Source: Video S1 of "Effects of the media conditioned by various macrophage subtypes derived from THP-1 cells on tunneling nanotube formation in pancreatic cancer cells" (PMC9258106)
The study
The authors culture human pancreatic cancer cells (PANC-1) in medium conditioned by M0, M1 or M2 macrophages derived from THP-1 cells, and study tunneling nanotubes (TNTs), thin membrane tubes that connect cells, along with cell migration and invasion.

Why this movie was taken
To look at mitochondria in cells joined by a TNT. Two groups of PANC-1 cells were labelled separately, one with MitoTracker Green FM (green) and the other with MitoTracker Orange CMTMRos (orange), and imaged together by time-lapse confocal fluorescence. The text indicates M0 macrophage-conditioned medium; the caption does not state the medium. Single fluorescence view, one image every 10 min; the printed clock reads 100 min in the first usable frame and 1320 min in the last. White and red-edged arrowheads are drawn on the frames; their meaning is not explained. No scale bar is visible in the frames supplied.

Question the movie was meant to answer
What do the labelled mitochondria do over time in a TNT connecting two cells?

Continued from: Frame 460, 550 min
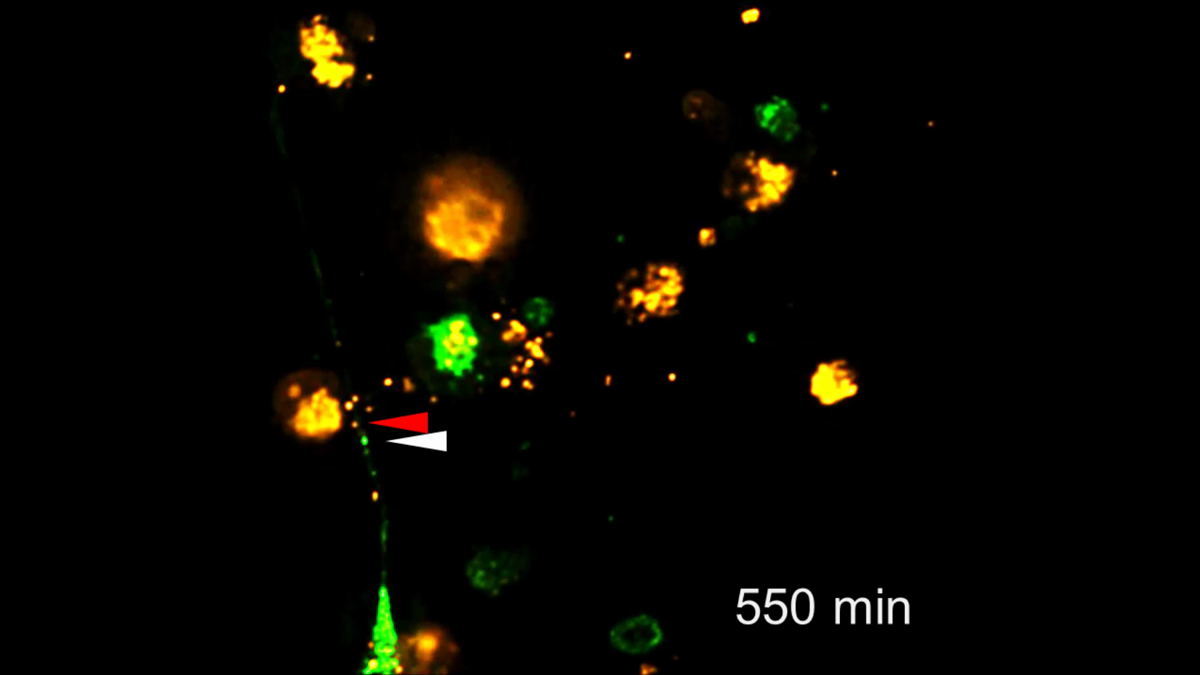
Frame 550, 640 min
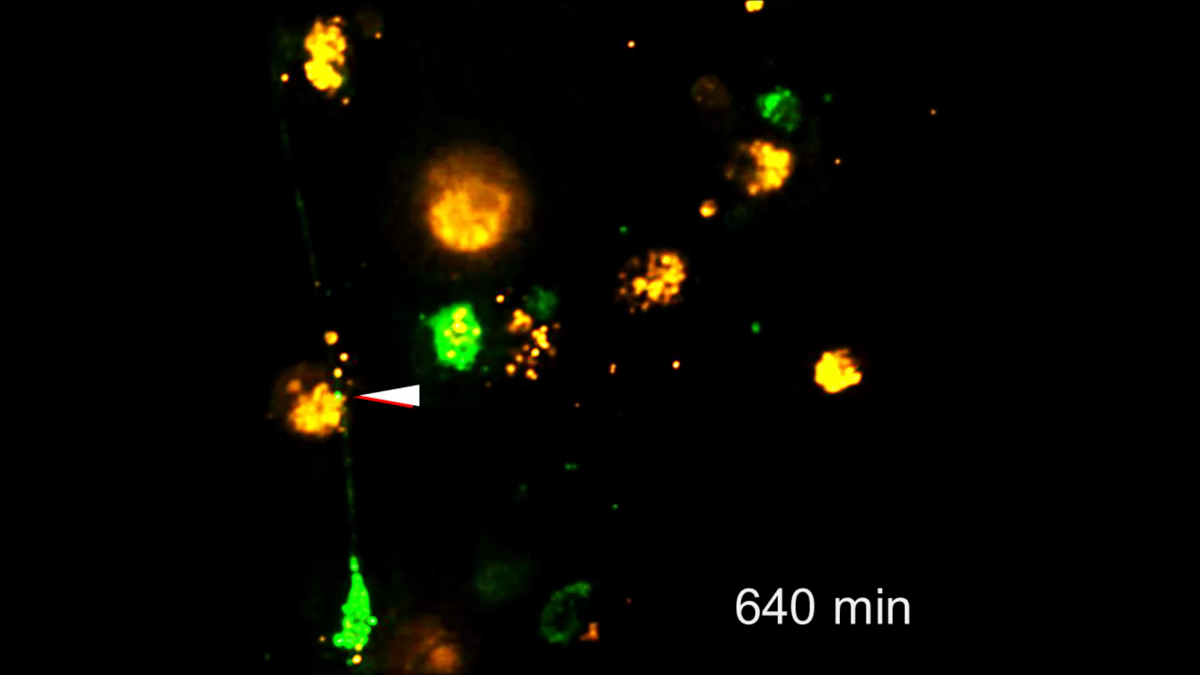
The Green punctum meets and passes a faint Orange spot between 600 and 610 min beside the rounded cell. Relative to debris, the Green punctum advances by more than half a rounded-cell diameter, while the faint Orange spot gains little lengthwise and by 640 min is hard to separate from that cell's edge. The brighter Orange spot that had come down from near the upper Orange cell does not cross: it waits beside the rounded cell until about 600 min, then turns back toward the upper cell ahead of the Green punctum. The encounter is therefore not shown to be an exchange between cargo from the two ends. Passing is also clearer in projection than in depth: the spots could use parallel tracks in the tube, or one could ride outside.

The second Orange-positive spot follows the Green punctum and moves faster. The bridge now shortens as its end cells approach slightly, so pulling alone cannot explain this; motor transport or surface flow fits better. The tube also swings against the rounded cell, so the Green punctum's overlap there does not show entry.

After 560 min, Orange fragments near the neighbouring Green cell drift sideways and gather along the bridge. Outside material can therefore line up with it, which weakens alignment as evidence of mitochondria within the tube. No spot reaches the opposite cell.

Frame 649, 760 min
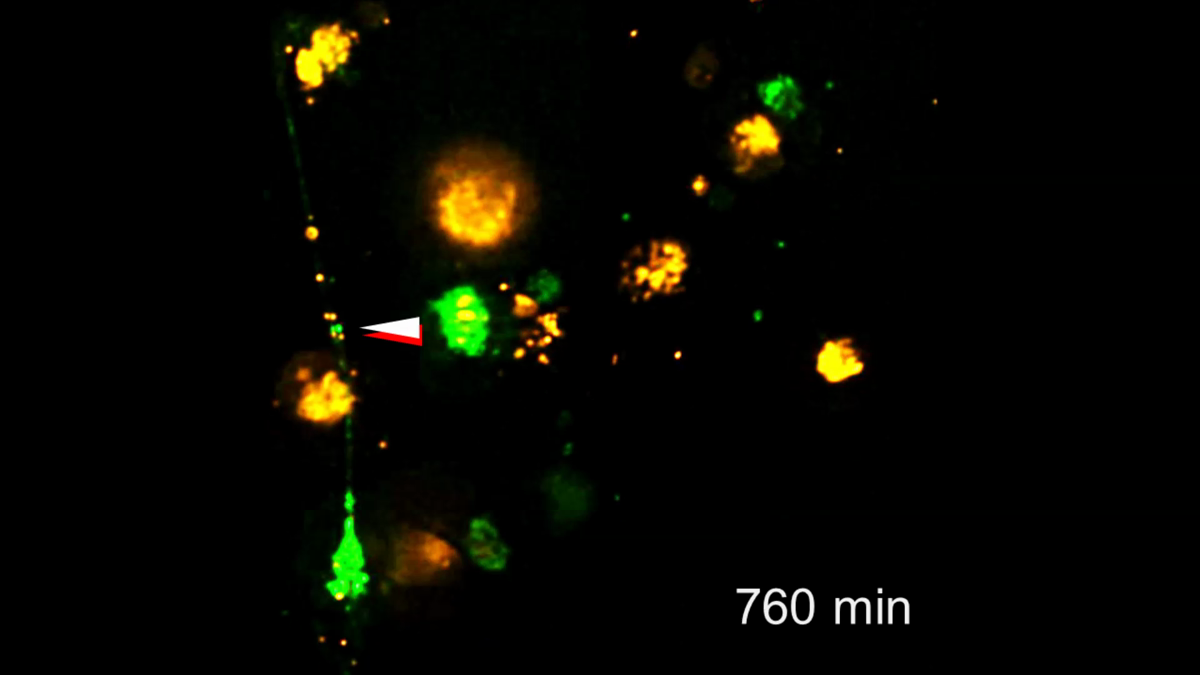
The Green cell now crawls toward the upper Orange cell and shortens the bridge by nearly one rounded-cell diameter, probably as tube membrane is taken back in, most likely at the Orange end. Relative to debris, the Green punctum advances about three quarters of a diameter, but its distance to the Green cell's tip stays constant throughout. It is therefore probably carried with the near segment, which corrects my preference for motor transport or surface flow, at least for this interval. It emerges beyond the rounded cell, so it did not enter it.

The faint Orange spot it passed stays close behind it and is carried along too. The second Orange-positive spot is lost against the rounded cell's edge at about 660 min, still roughly half a diameter behind, so whether it joins them is unresolved. Orange spots ahead move the same way, led by a fragment that drifted in from beside the neighbouring Green cell and including the bright spot that turned back; the leader covers over one diameter, so they spread apart. Stretching or flow of the far tube, additional transport, or loose material moving along its outside could explain this. None reaches the upper cell.

At the Green cell's tip, beaded mitochondria extend into the tube's neck. The large Orange cell remains round without dividing, further supporting arrest or death.

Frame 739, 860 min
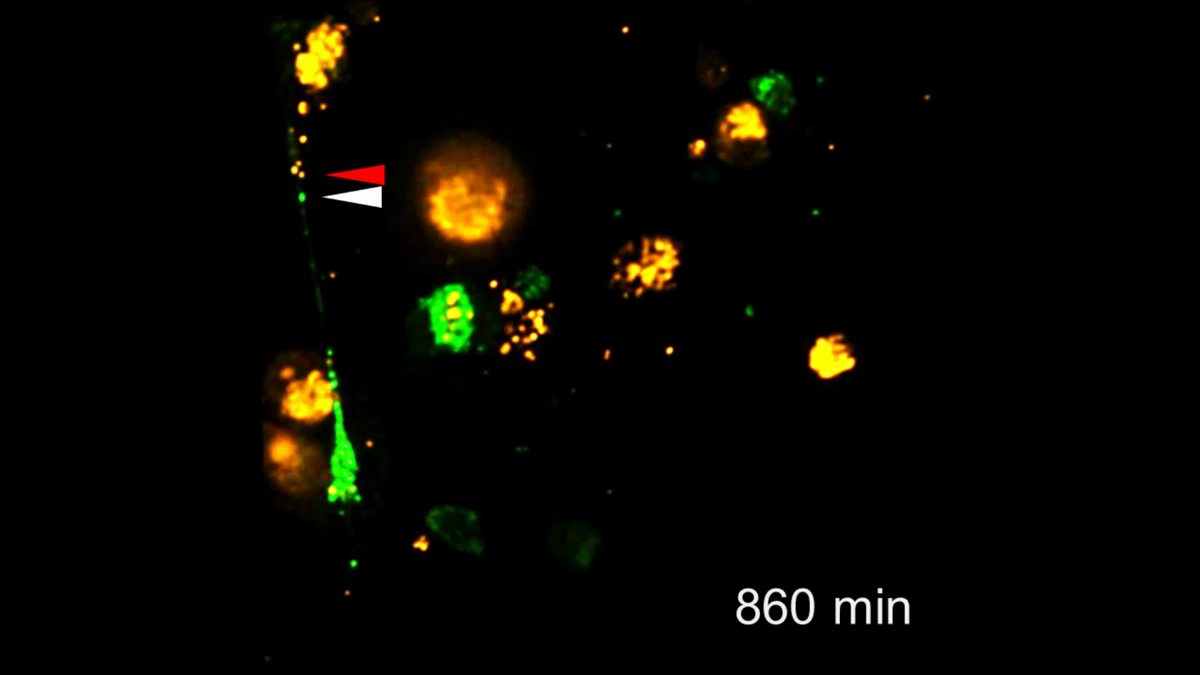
The Green cell hauls itself along the bridge line and the puncta travel almost in step, supporting carriage with a moving segment. Relative to debris, its beaded neck extends before about 790 min; then the body follows, advancing roughly one and a half rounded-cell diameters while the upper Orange cell stays put. The Green punctum accelerates and covers about two diameters, fastest at 830–850 min. Its small lead over the body could reflect neck extension, with motor transport possible on top.

The Orange spots ahead move similarly, the leader now close to the upper cell, though none visibly enters. The marked Orange spot ends ahead of the Green punctum, but crowding makes overtaking uncertain. The tube appears to run along this cell's flank into a faint Green sheet beside it, so my naming of this cell as the bridge's partner is unproven.

A dim, spread Orange cell brushes a small Green cell; by 820 min an Orange fragment remains there, probably shed material, with uptake unproven. Between 840 and 850 min this dim cell disappears from one flank of the Green cell, and what is probably the same cell appears on the other, wedged against the rounded cell. The move coincides with the Green cell's fastest advance, so the two may have slid past each other, but nothing here shows which drove it.

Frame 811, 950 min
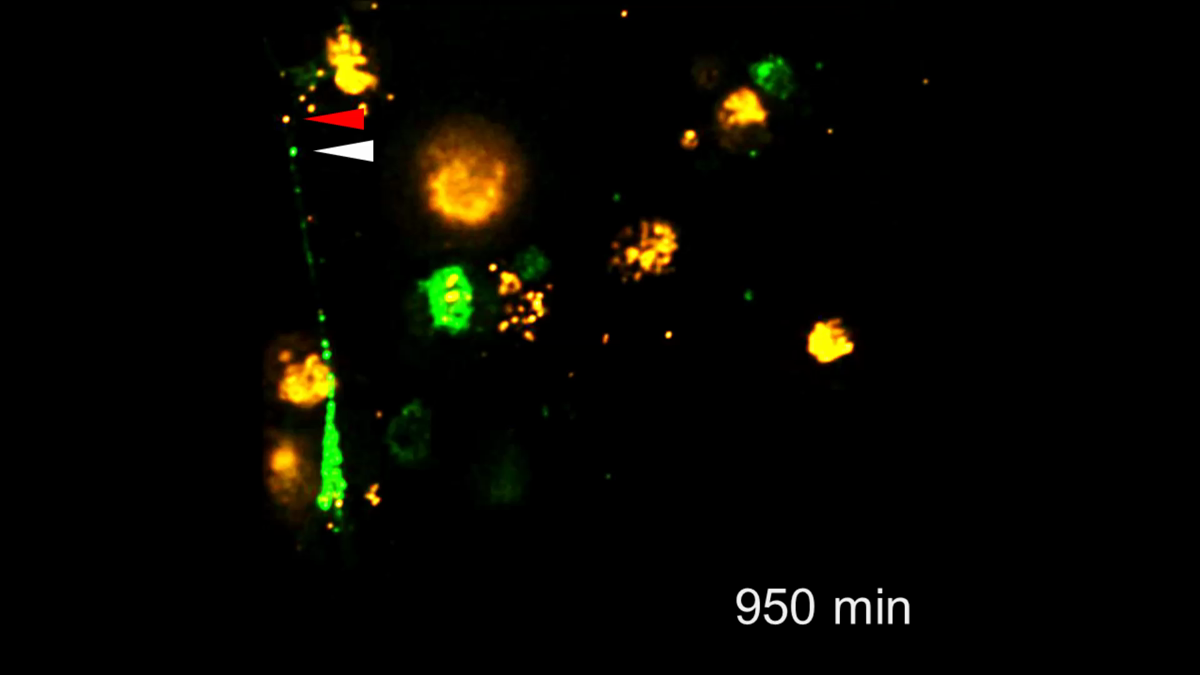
The bridge carries its puncta forward until about 890 min, then stalls. Relative to stationary debris, the Green punctum, the marked Orange spot and the beaded neck tip advance nearly together by about half a rounded-cell diameter and keep their spacing, again favouring carriage with a moving segment over independent motor transport. They then hold position while the rear of the Green cell extends backward and its body lengthens and narrows. Its hauling has therefore stopped, perhaps balanced by rear adhesion or renewed spreading.

The upper Orange cell moves sideways off the bridge line, mostly late in the interval, and the crowded Orange spots separate: a large one follows that cell while the marked one stays on the bridge line. So the cluster was not all cargo in one tube. The bridge appears to continue toward faint, branched Green material beside this cell, further weakening my naming of it as the partner. No spot visibly transfers.

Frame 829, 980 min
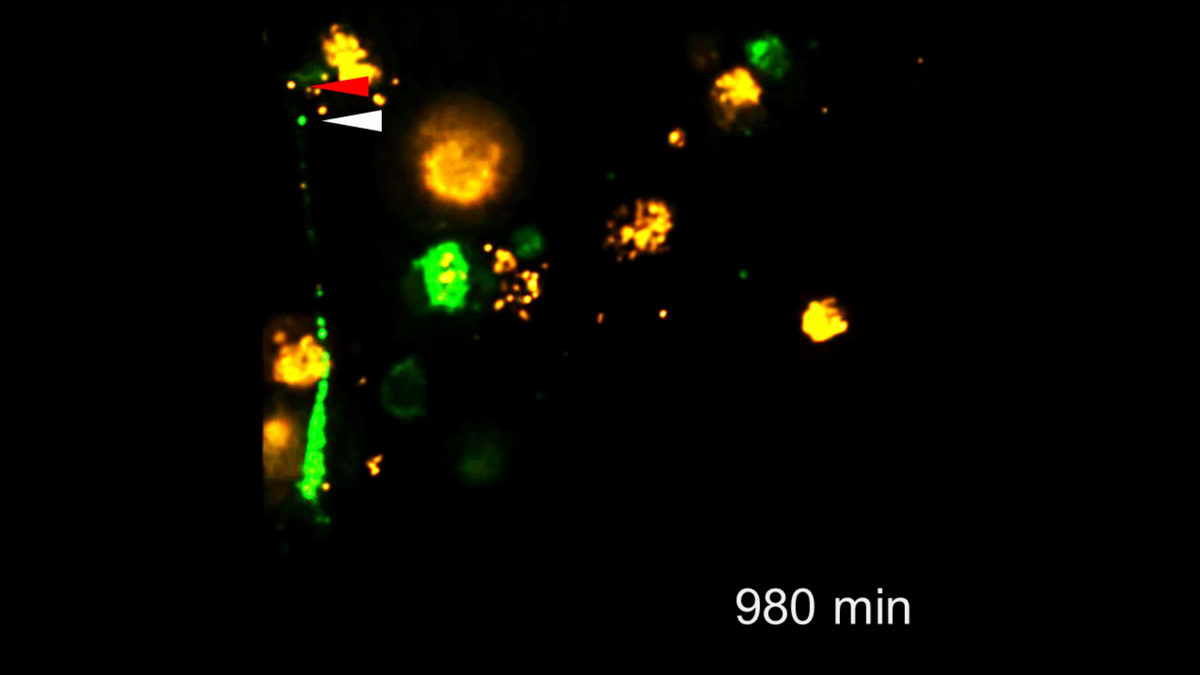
The bridge's outer segment resumes sliding toward its far end while the Green cell stays anchored. Relative to stationary debris, the marked Orange spot and a smaller Orange spot farther back on the bridge line each advance by about a fifth of a rounded-cell diameter and the Green punctum by little more than a tenth, mostly by 970 min, while the beaded mitochondria in the Green cell's neck hardly move. The puncta's gap to the neck therefore widens slightly, so carriage by the Green cell does not fully explain this small step; membrane being drawn in at the far end, or slow transport, could.

The upper Orange cell, its loose spots and the faint Green material shift back toward the Green cell and sideways, so simple pulling by a retreating partner does not fit. By 980 min the outer bridge has swung sideways with them, pivoting near the neck, which supports attachment somewhere in this group without identifying the partner.

The marked Orange spot now lies at the edge of the faint Green material, but entry is not shown. The Green cell's rear still shifts slightly backward and sideways.

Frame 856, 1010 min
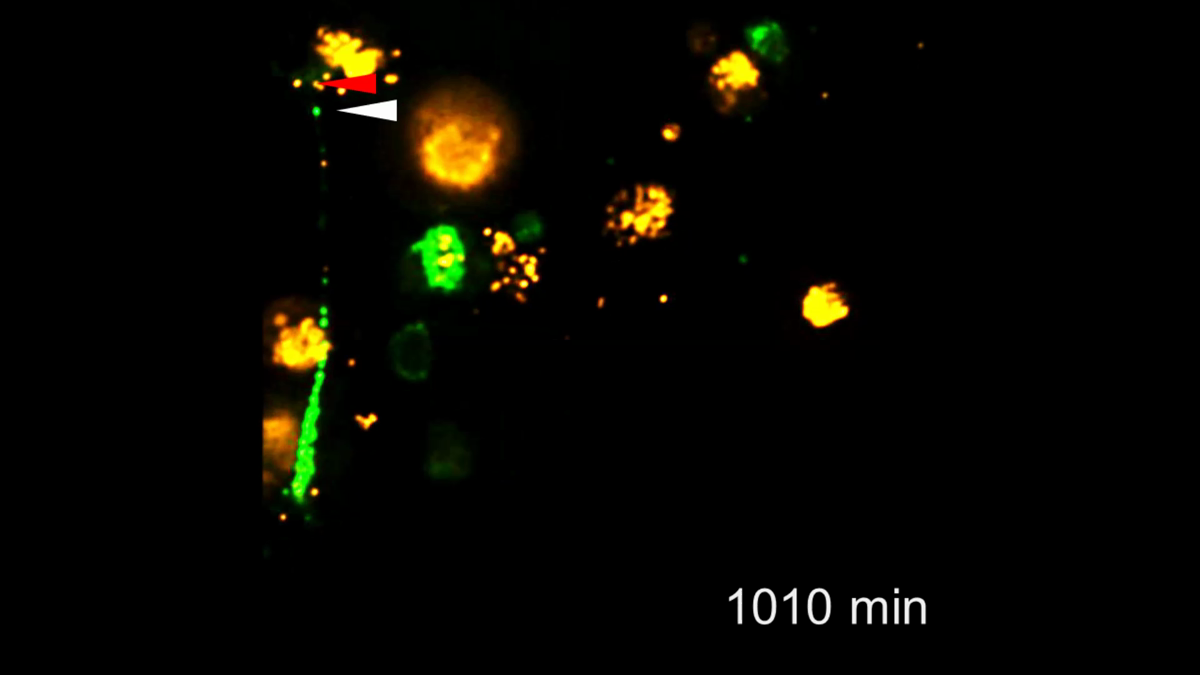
The bridge's forward slide stops, and its outer segment swings sideways as the far-end group moves back toward the Green cell. Relative to stationary debris, the Green punctum shifts sideways by about a quarter of a rounded-cell diameter, mostly by 990 min, and slips slightly backward. The beaded neck also slips back slightly, so their spacing holds, which suggests carriage with the bridge. The advance at 970 min was therefore transient.

The smaller Orange spot creeps forward along the bridge instead, narrowing its gap to the Green punctum by about a fifth. This relative movement across successive frames favours slow transport or surface flow for that spot, though uneven slackening of the tube could contribute.

The Green cell's rear extends backward by more than a quarter diameter and its body narrows, probably through rear adhesion and traction. The neck stays beside the rounded cell, perhaps anchored there. The marked Orange spot remains at the edge of the faint Green material, with no transfer shown.

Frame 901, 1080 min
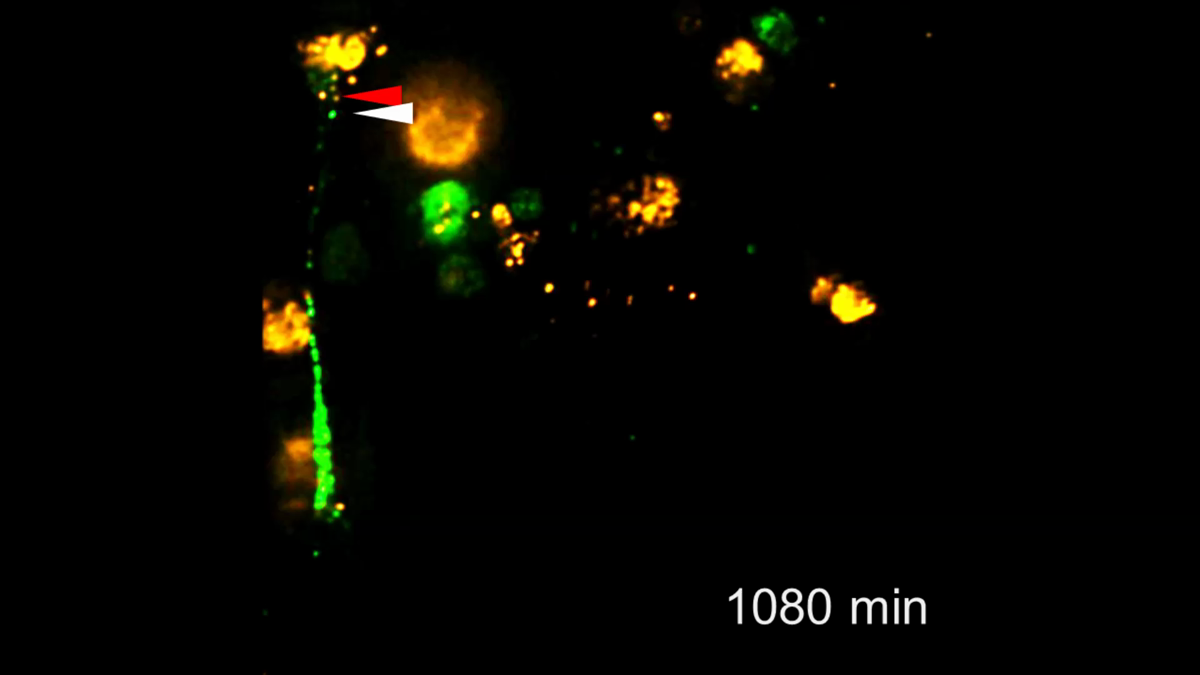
The bridge shortens between the Green punctum and the Green cell's neck as the far-end group moves back toward the Green cell. Relative to stationary debris, the marked Orange spot at the faint Green material returns by about a third of a rounded-cell diameter, the Green punctum by less than a quarter. The material therefore closes on the punctum, which has not advanced into it.

The smaller Orange spot reverses, moving steadily back by just over half a diameter. It outpaces the Green punctum while a spot near the neck hardly moves lengthwise, so uniform slackening fails; two-way transport, surface flow or local sliding fits better. By 1050 min it sits at the tube's flank, which favours the outside. This corrects the sustained forward movement I suggested at 1010 min.

The Green cell's rear creeps back by another quarter diameter by 1050 min, while the neck and rounded cell keep their places. At 1080 min, after a 30-min gap, the rear has swung sideways. The neck and rounded cell look shifted too, but debris elsewhere is doubled and displaced in that image, so their joint shift is probably an imaging offset and not evidence of adhesion. The neighbouring Green cell rounds up and moves up against the large Orange cell. No transfer is shown.

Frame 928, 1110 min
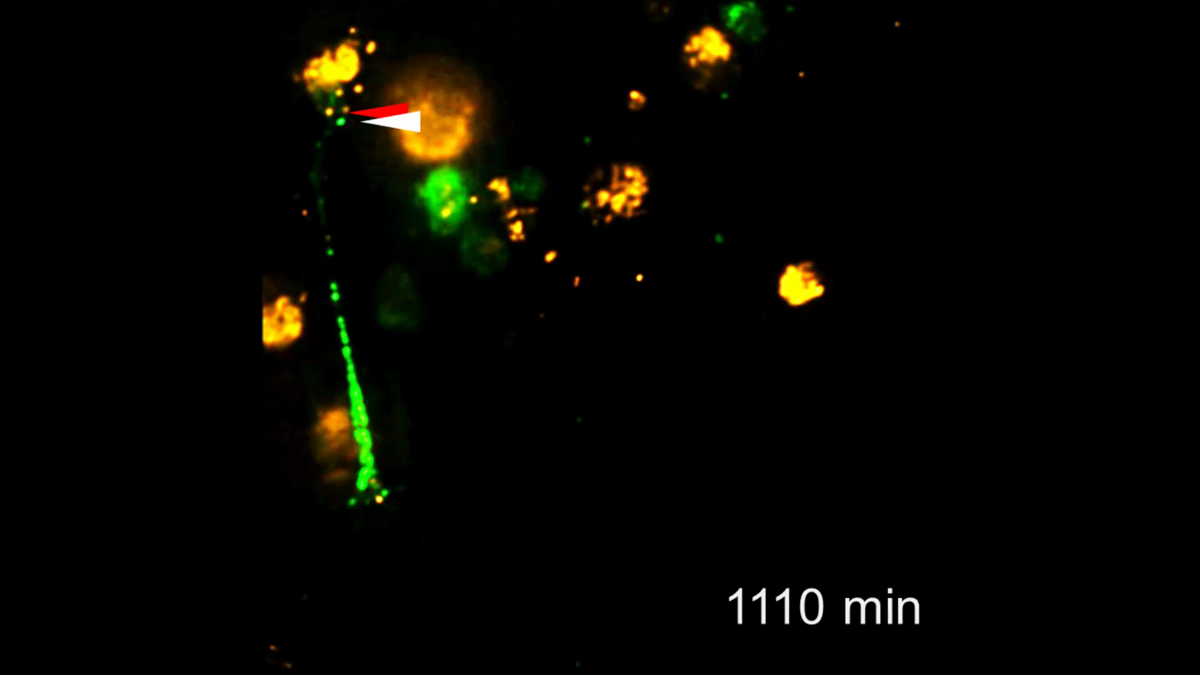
The bridge slackens as its far-end group moves back toward a Green cell that has come free of the rounded cell. Relative to stationary debris, the Green punctum and marked Orange spot move back by roughly a third to a half of a rounded-cell diameter while the neck hardly moves lengthwise. The tube partly shortens and partly bows near its far end, so tension has probably dropped.

The Green cell shifts sideways by most of a diameter, while the rounded cell essentially stays where it has been. A gap opens between them by 1090 min and widens, so the contact there was not a lasting adhesion. The tube survives this separation. A second, dimmer Orange cell, pressed against the Green cell's flank, moves sideways with it, so these two may be adherent or may simply be migrating together.

The smaller Orange spot keeps moving toward the Green cell but falls progressively to one side of the bridge. It is therefore probably outside the tube, loosely tethered or separate, which weakens it as evidence for two-way transport. The two marked puncta draw slightly closer together beside the faint Green material; no transfer is shown.

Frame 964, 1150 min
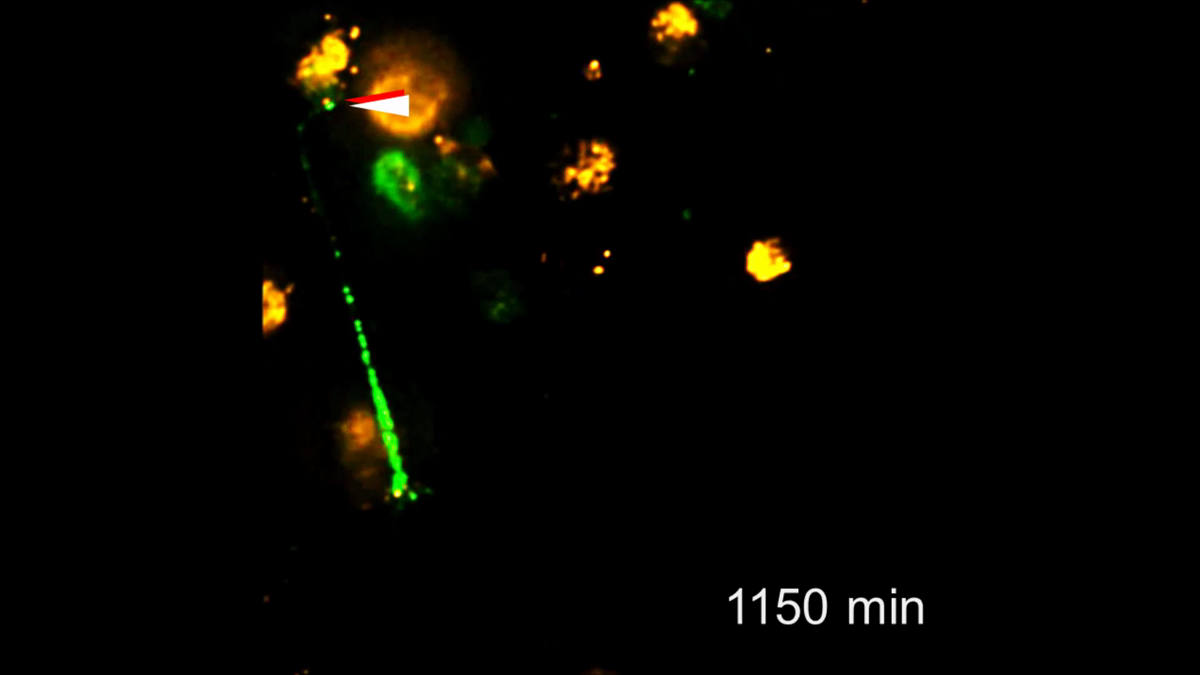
The bridge lengthens again as the Green cell moves away sideways and backward faster than its far-end group. Relative to stationary debris, the Green cell's rear shifts by just over one rounded-cell diameter, with the largest step after 1140 min, while the Green punctum follows by only about a third. The neck and the beads just ahead keep nearly the same spacing, so most new length appears farther out, by stretching or membrane supply. The near tube straightens and tilts, yet a hooked bend persists near the far end, where the tube is perhaps stuck or loosely held. The slackening at 1110 min was therefore temporary.

The rounded cell is left behind, and its gap to the Green cell's neck keeps widening. The second, dimmer Orange cell instead stays against the Green cell's flank and travels nearly as far as the cell does, so adhesion or shared traction between these two is possible.

The Green punctum and an Orange spot come to overlap beside the faint Green material; neither fusion nor transfer is shown. Away from the bridge, a dim Green cell and an Orange fragment follow similar curved paths, suggesting an unseen attachment or common flow. Spots can therefore travel without this tube.

